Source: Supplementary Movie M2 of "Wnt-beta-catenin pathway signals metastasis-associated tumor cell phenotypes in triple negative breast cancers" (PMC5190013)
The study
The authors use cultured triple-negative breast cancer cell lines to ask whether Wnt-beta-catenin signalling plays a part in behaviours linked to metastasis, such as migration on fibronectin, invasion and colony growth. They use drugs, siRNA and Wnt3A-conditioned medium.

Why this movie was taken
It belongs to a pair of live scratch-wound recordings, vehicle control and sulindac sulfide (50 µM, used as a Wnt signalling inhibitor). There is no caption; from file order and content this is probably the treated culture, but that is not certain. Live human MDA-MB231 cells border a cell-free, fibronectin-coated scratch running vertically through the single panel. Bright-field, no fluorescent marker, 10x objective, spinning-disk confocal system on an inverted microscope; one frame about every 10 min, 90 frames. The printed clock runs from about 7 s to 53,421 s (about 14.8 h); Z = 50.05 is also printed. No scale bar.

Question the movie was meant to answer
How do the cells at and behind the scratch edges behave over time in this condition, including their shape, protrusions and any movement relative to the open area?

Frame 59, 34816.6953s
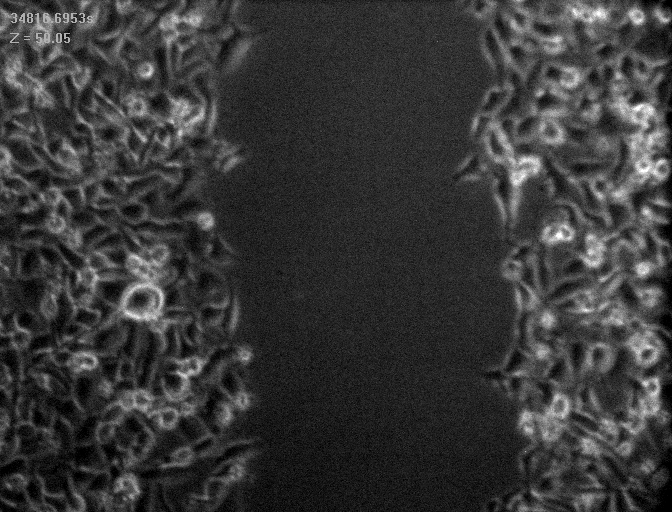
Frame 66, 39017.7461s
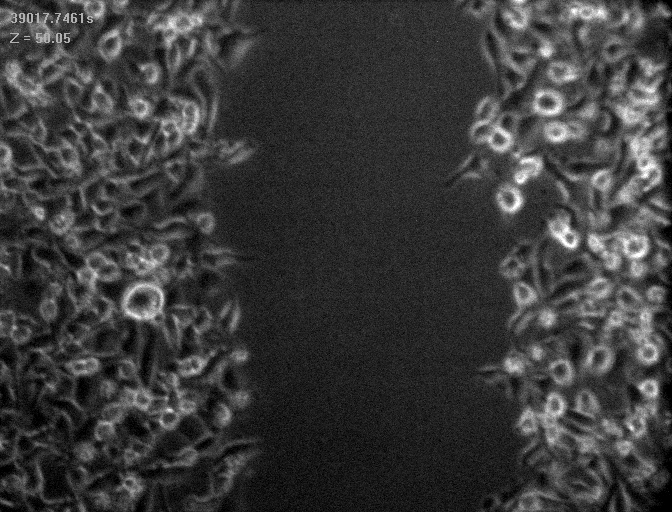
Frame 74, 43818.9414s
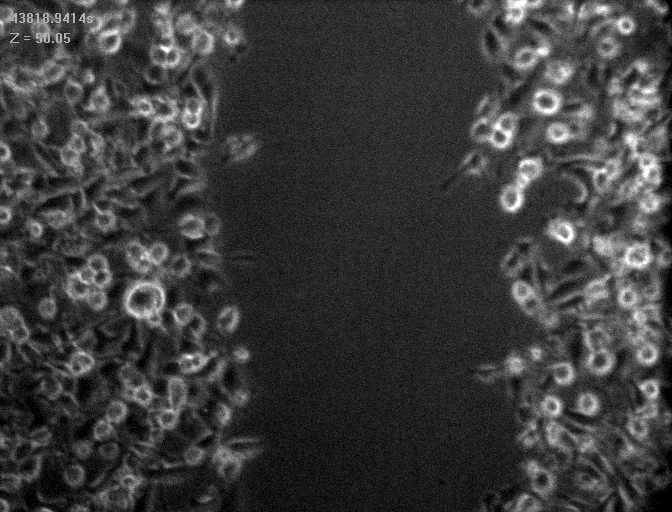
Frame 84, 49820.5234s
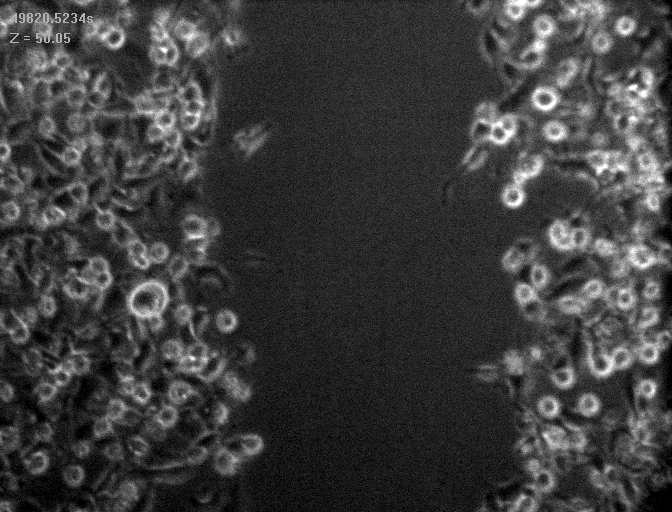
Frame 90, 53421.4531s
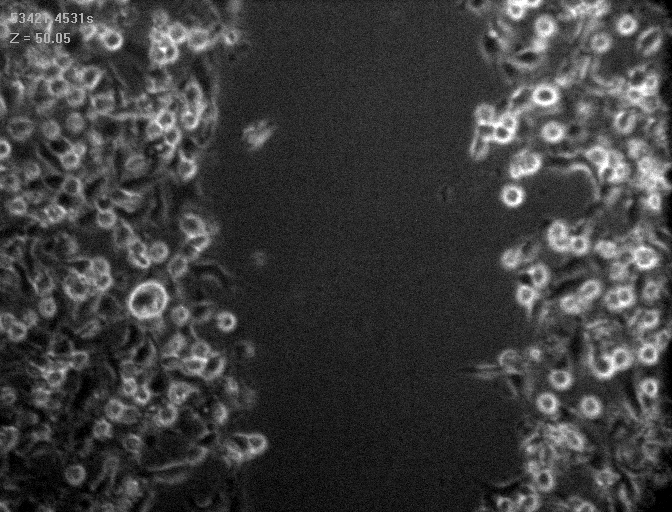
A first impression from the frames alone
Long-lived round cells neither divide, respread nor obviously fragment; a microtubule effect could unite this with lost polarity and collapse. Two cells behind the active margin round up at about frames 59-64 and stay smooth, nearly stationary rings to frame 90, more than four hours, without visible division; similar rings become common on both sides. Normal mitotic rounding usually lasts well under this, while apoptotic bodies often become granular, as the adjacent mass does at about frame 77. A stable smooth ring could be mitotic arrest or a living, poorly attached cell. One untested idea links the phenotypes: microtubule disruption can arrest mitosis, weaken polarity and raise contractility through GEF-H1 and RhoA, and some sulindac-derived compounds are known to disturb microtubules. Whether this treatment does so here is a guess; loss of adhesion alone remains simpler for many cells.

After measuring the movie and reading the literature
Treated cells round up and stay round
In one drug-treated scratch wound many breast cancer cells become round, and 24 of 36 large long-lasting round cells were still round when recording stopped, whereas about 10 of 18 round cells viewed in the control split in two within an hour; whether the treated cells are poorly attached, dying or stuck in division was not tested.

The tests that would settle the question, markers for mitosis, microtubules, death and adhesion, cannot be run on this movie. What follows is what can be seen, then what is inferred.

Both named cells are real (2 of 2). They become smooth rings at about frames 63 and 59 and stay so to frame 90, about 4.7 and 5.3 hours, without dividing or respreading. The body beside the lower ring at frame 64 is a neighbour.

They belong to a population. In the treated field 51 of 189 ring tracks last four hours or more, against 5 of 256 in the control; across settings and with a degraded control the ranges are 24-29% and 2-10%. About 10 of 18 control episodes viewed divide after 30-50 minutes; none of 36 viewed treated episodes unambiguously does. That comparison used unequal brightness cuts and unblinded reading, many of the 36 are not fully rounded cells, and one early treated cell may have divided.

The claim that rings do not fragment is too wide. One ring turns granular after five hours, another loses its form, a third cell blebs and later looks double. Of 36 larger long rings, 24 are simply still present at the end, with unknown fate.

Is it mitotic arrest through microtubules? It cannot be told from here. The balance leans against it as the main cause. Starts of long rings increase late, while an arrest of cycling cells should collect them steadily. Rings shrink by a median of 10%, in 31 of 42, whereas mitotic cells swell. A giant cell is affected as well. Each point has a counterweight: 16 long tracks start in the first ten frames, starts of all tracks rise less, brightness climbs, the oldest rings do not shrink, control mitoses were not measured for radius, and the lower ring rounds as fast as a control mitosis. I found no paper linking sulindac sulfide to tubulin.

The simpler reading is retraction and adhesion loss under drug stress, which looks much like mitotic rounding. The dose is near published growth IC50 values, and the paper shows actin disruption and falling confluence in other lines. Fig. 2E prints the rounded state at 14.3 h without comment.

With one field per condition, the modest point is that migration block and widespread rounding occur together here, so this movie alone may not isolate a Wnt effect on motility.

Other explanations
Mitotic arrest, with or without microtubule damage (about 15% as main cause; a minority could well be arrested). For: rings outlast control mitosis several-fold, 0 clear divisions in 36 episodes, the lower ring rounds quickly. Against: late increase in starts and smaller rings, both with the caveats above; giant cell also rounds; no paper found linking sulindac sulfide to tubulin. Untested.
GEF-H1/RhoA contraction of interphase cells (about 5%). For: microtubule drugs cause it. Against: reported as rapid, whereas rounding mounts over hours. Untested.
Photodamage or culture decline unrelated to drug (about 10%). For: one field per condition, exposure settings unknown. Against: control imaged at the same interval stays spread and closes its wound.
Focus, contrast or brightness artefact (below 5% for the rings themselves, though it may inflate counts). For: different z, contrast, rising brightness. Against: spread cells become rings frame by frame, and degrading the control does not reproduce the difference.

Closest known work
Nearest for drug and cell line: PMC9913705 (opened at passages): sulindac sulfide growth IC50 58.8-83.7 uM in breast lines; its amide analogue raises caspase 3/7 within 6 h, including in MDA-MB-231. Same: drug family, cell line, toxic range. Differs: no time-lapse of rounding; caspase data are for the analogue.
Nearest for the cell behaviour: PMC10165398 (opened at passages): HeLa interphase cells losing adhesion round much as mitotic cells do. Differs: Accutase, minutes, no drug.
PMC4884969 (opened at passages): motility and viability with sulindac sulfide and its amide in MDA-MB-231; no rounding lifetimes seen in the passages read.
PMC13559774 (opened at passages): paclitaxel and GEF-H1 contraction; no sulindac passage returned.
PMC10612326 (opened at passages): sulindac sulfide, Notch and mammospheres.
PMC2805153 and PMC5962841: known by title only, not available; they may hold cell-cycle or apoptosis data.
Left as new: only the time course and persistence of rounding in this one movie, with its contrast to the control.

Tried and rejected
Possible division of the lower ring at frame 64: the second dim ring comes from a neighbouring dark cell seen at 58-63. Tight linking or sharper optics as the cause of the treated-control difference: the gap narrows (control up to 10%) but remains. Age-specific shrinkage: the sign reverses in the oldest bin, so only the overall fall is kept, with caveats. The detector marks some spread cells and some background specks in the control gap. My earlier point that neighbouring cells round together was not measured and is withdrawn. Not run: blinded fate scoring, matched brightness cuts for division counts, ring radius in control mitoses. Literature searches for sulindac sulfide and tubulin gave no direct support, which is not proof of absence.

